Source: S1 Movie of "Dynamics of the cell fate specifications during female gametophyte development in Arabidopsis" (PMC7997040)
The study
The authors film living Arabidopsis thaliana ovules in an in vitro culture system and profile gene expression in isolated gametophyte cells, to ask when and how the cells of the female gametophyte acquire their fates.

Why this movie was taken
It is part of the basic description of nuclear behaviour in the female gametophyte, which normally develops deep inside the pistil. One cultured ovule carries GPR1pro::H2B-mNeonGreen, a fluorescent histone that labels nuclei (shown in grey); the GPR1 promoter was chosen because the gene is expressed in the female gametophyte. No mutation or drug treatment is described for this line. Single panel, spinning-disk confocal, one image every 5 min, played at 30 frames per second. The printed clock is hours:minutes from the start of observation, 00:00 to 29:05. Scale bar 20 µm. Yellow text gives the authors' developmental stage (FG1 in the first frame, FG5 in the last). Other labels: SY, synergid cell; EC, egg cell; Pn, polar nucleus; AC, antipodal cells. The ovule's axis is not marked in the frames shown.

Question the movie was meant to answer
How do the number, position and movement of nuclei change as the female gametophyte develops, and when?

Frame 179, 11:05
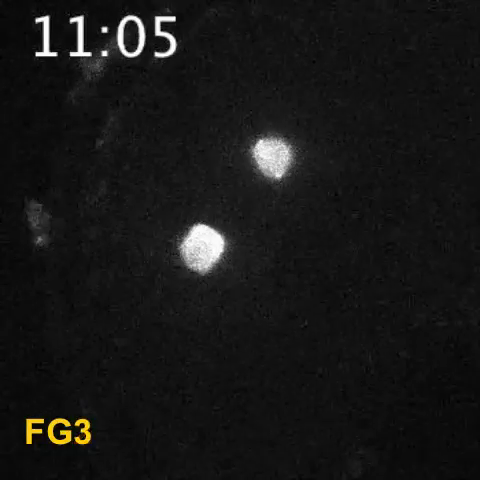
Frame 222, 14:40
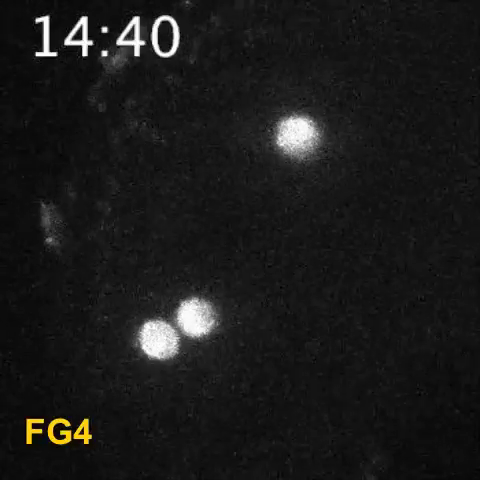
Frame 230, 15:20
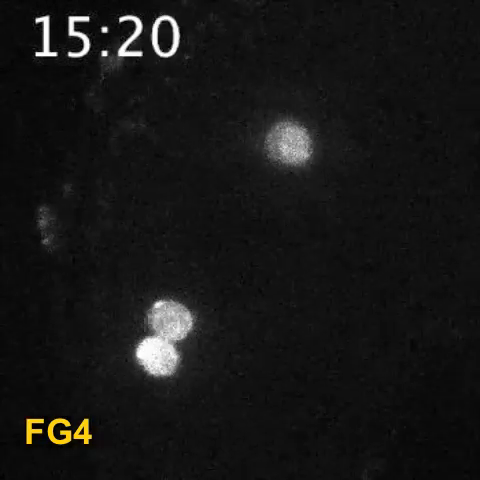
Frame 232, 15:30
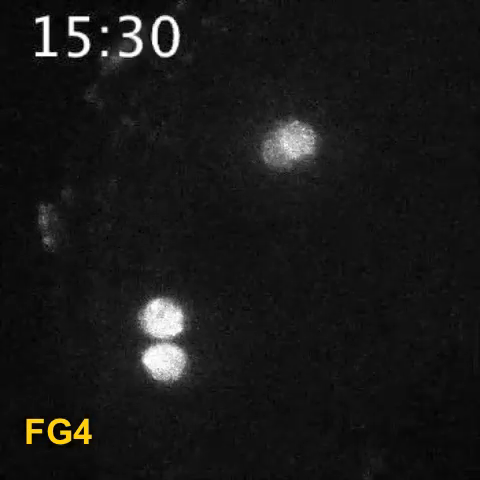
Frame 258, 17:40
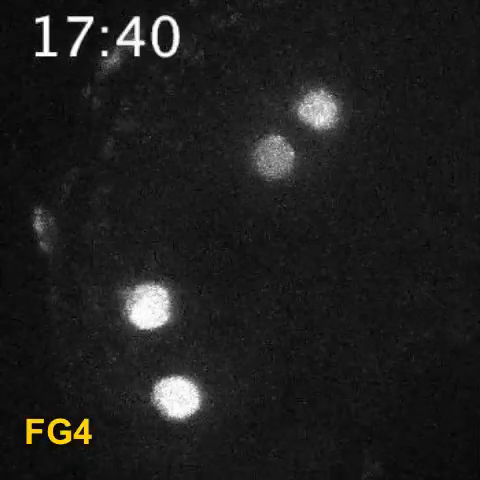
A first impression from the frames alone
Sister nuclei at the antipodal pole may swap inner and outer places before the third mitosis. Frames: at 13:15 and 14:05 the brighter sister lies on one side (nearer the sporophytic patch) and the dimmer one on the other. They merge into one outline at 14:40. At 14:55 the brighter one is still on its original side, but from 15:30 to 15:45 it is on the opposite, outward side and the dimmer one is inner. Inference: if brightness tracks identity or depth, the pair kept rotating through depth and exchanged sides instead of returning. The notes treat this interval only as overlap. It matters because the inner FG4 nucleus later yields this pole's polar nucleus. Spindle orientation at the second mitosis would then not fix which sister becomes its parent; interphase rotation would. A brightness exchange caused by changing depth, without crossing, could look similar.

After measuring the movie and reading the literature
Do sister nuclei in the embryo sac swap places?
In one filmed Arabidopsis ovule, the brighter of two sister nuclei at the chalazal end is on one side before they overlap and on the other side afterwards, but the flattened movie cannot tell whether the nuclei passed each other or only their brightness changed, and the one other movie that could be checked shows no passing.

First, the tests that this claim needs. Tracking the sisters in the original z-stacks, or marking one by photoconversion, cannot be done here. The one control that could be run, the chalazal pair of S2, came out against the claim: no crossing, 0 of 1.

What is seen is firm. At the chalazal end of the four-nucleate gametophyte in S1, the lower-left sister is brighter in 9 of 9 frames before the pair overlaps, and the upper-right one in 43 of 43 frames afterwards. The change also appears without fitting, as a reversal in the skew of the pair's intensity.

What is untested is whether the nuclei changed places. The frames are maximum-intensity projections. For about 75 min the centres lie within about 3.7 um of each other for nuclei about 6 um wide, so they must be stacked in depth and cannot change depth order then (inference). Before the overlap the dim sister is also blurrier, as a deeper nucleus would be. If brightness kept following depth, the pair crossed.

Four measurements go against this. In frames 226-228 two equally bright nuclei fit as well as a bright and a dim one. The fitted separation stalls, then jumps. After separation the two are equally blurred. And in S2 the outer sister stays 1.3-1.8 times brighter than the inner one when both are equally sharp, so brightness is not simply depth: 'outer bright' may belong to the position. S2 has another marker and may have been imaged and displayed differently. I put crossing at about 0.4.

The micropylar pair is clearer. In S1 its resolved sisters turn in the image from about 30 to 114 degrees between 13:15 and about 16:00; in S2 they turn in the same sense, by eye from upper right to upper left and by fit from about 85 to 150 degrees (early frames poorly fitted). That is 2 of 2 movies, and agrees with the paper's migration along the surface, so it is not new.

The paper's own account has the second division leave the sisters orthogonal to the axis and then move, so later movement already helps to set inner and outer. The nearest known result is therefore the source paper, PMC7997040. Left as new is only a possible full exchange in one ovule. Its Fig 1A contains the suggestive frames, its Fig 2A shows none in the other ovule, and the text mentions none. Cause, frequency and any effect on the polar nucleus are untested.

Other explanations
1. Crossing through depth (the reader's reading), about 0.4. For: brightness order is stable on both sides and flips only across the overlap; nuclei about 6 um wide cannot change depth order while their centres project within about 3.7 um (inference), so if brightness follows depth the bright one is the same nucleus; before overlap the dim nucleus is blurrier (3.45+-0.29 v 2.09+-0.32), as a deeper one would be; radii grow evenly under crossing (+1.5 and +2.1 px) but unevenly without (+2.8 and +0.9), weak, as SDs are 0.4-1.1 px. Against: all points under the best explanation, and S2, 0 of 1.
2. Display artefact, drift or splicing, about 0.05. The order is stable over dozens of frames and the change is local to one pair.
Brightness as an identity tag is weak in general: the resolved micropylar pair of S1 also changes brightness order, within ratios of about 0.8-1.3 and near saturation.

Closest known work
PMC7997040 (source; opened): nearest known. Same movie; reports that FG4 sisters turn from orthogonal to axial at the chalazal end. Left as new: only the possible exchange of places, which is untested. PMC9513470 (opened at passages): nuclear spacing between egg and central cell at FG6-FG7 in tonoplast pump mutants; no tracking of FG4 sisters. PMC11511747, PMC4430233, PMC3778002: abstract openings only, not opened; other steps. Seven searches found no report of an exchange; open PMC titles and abstracts only.

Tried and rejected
Two-disc tracking through the overlap (sum, max, equal): degenerate in frames 221-230 (a check returned nothing). Edge sharpness as depth cue: useful before, not after. Brightness as identity or depth tag: contradicted by S2 at equal sharpness. Outline enhancement for a local axis: masked by glow. S2 fits are limited: radii sit at the upper bound in many frames, and the out-of-focus micropylar nucleus before frame 194 is poorly fitted. My first draft put crossing at 0.5; the S2 measurement lowered it.

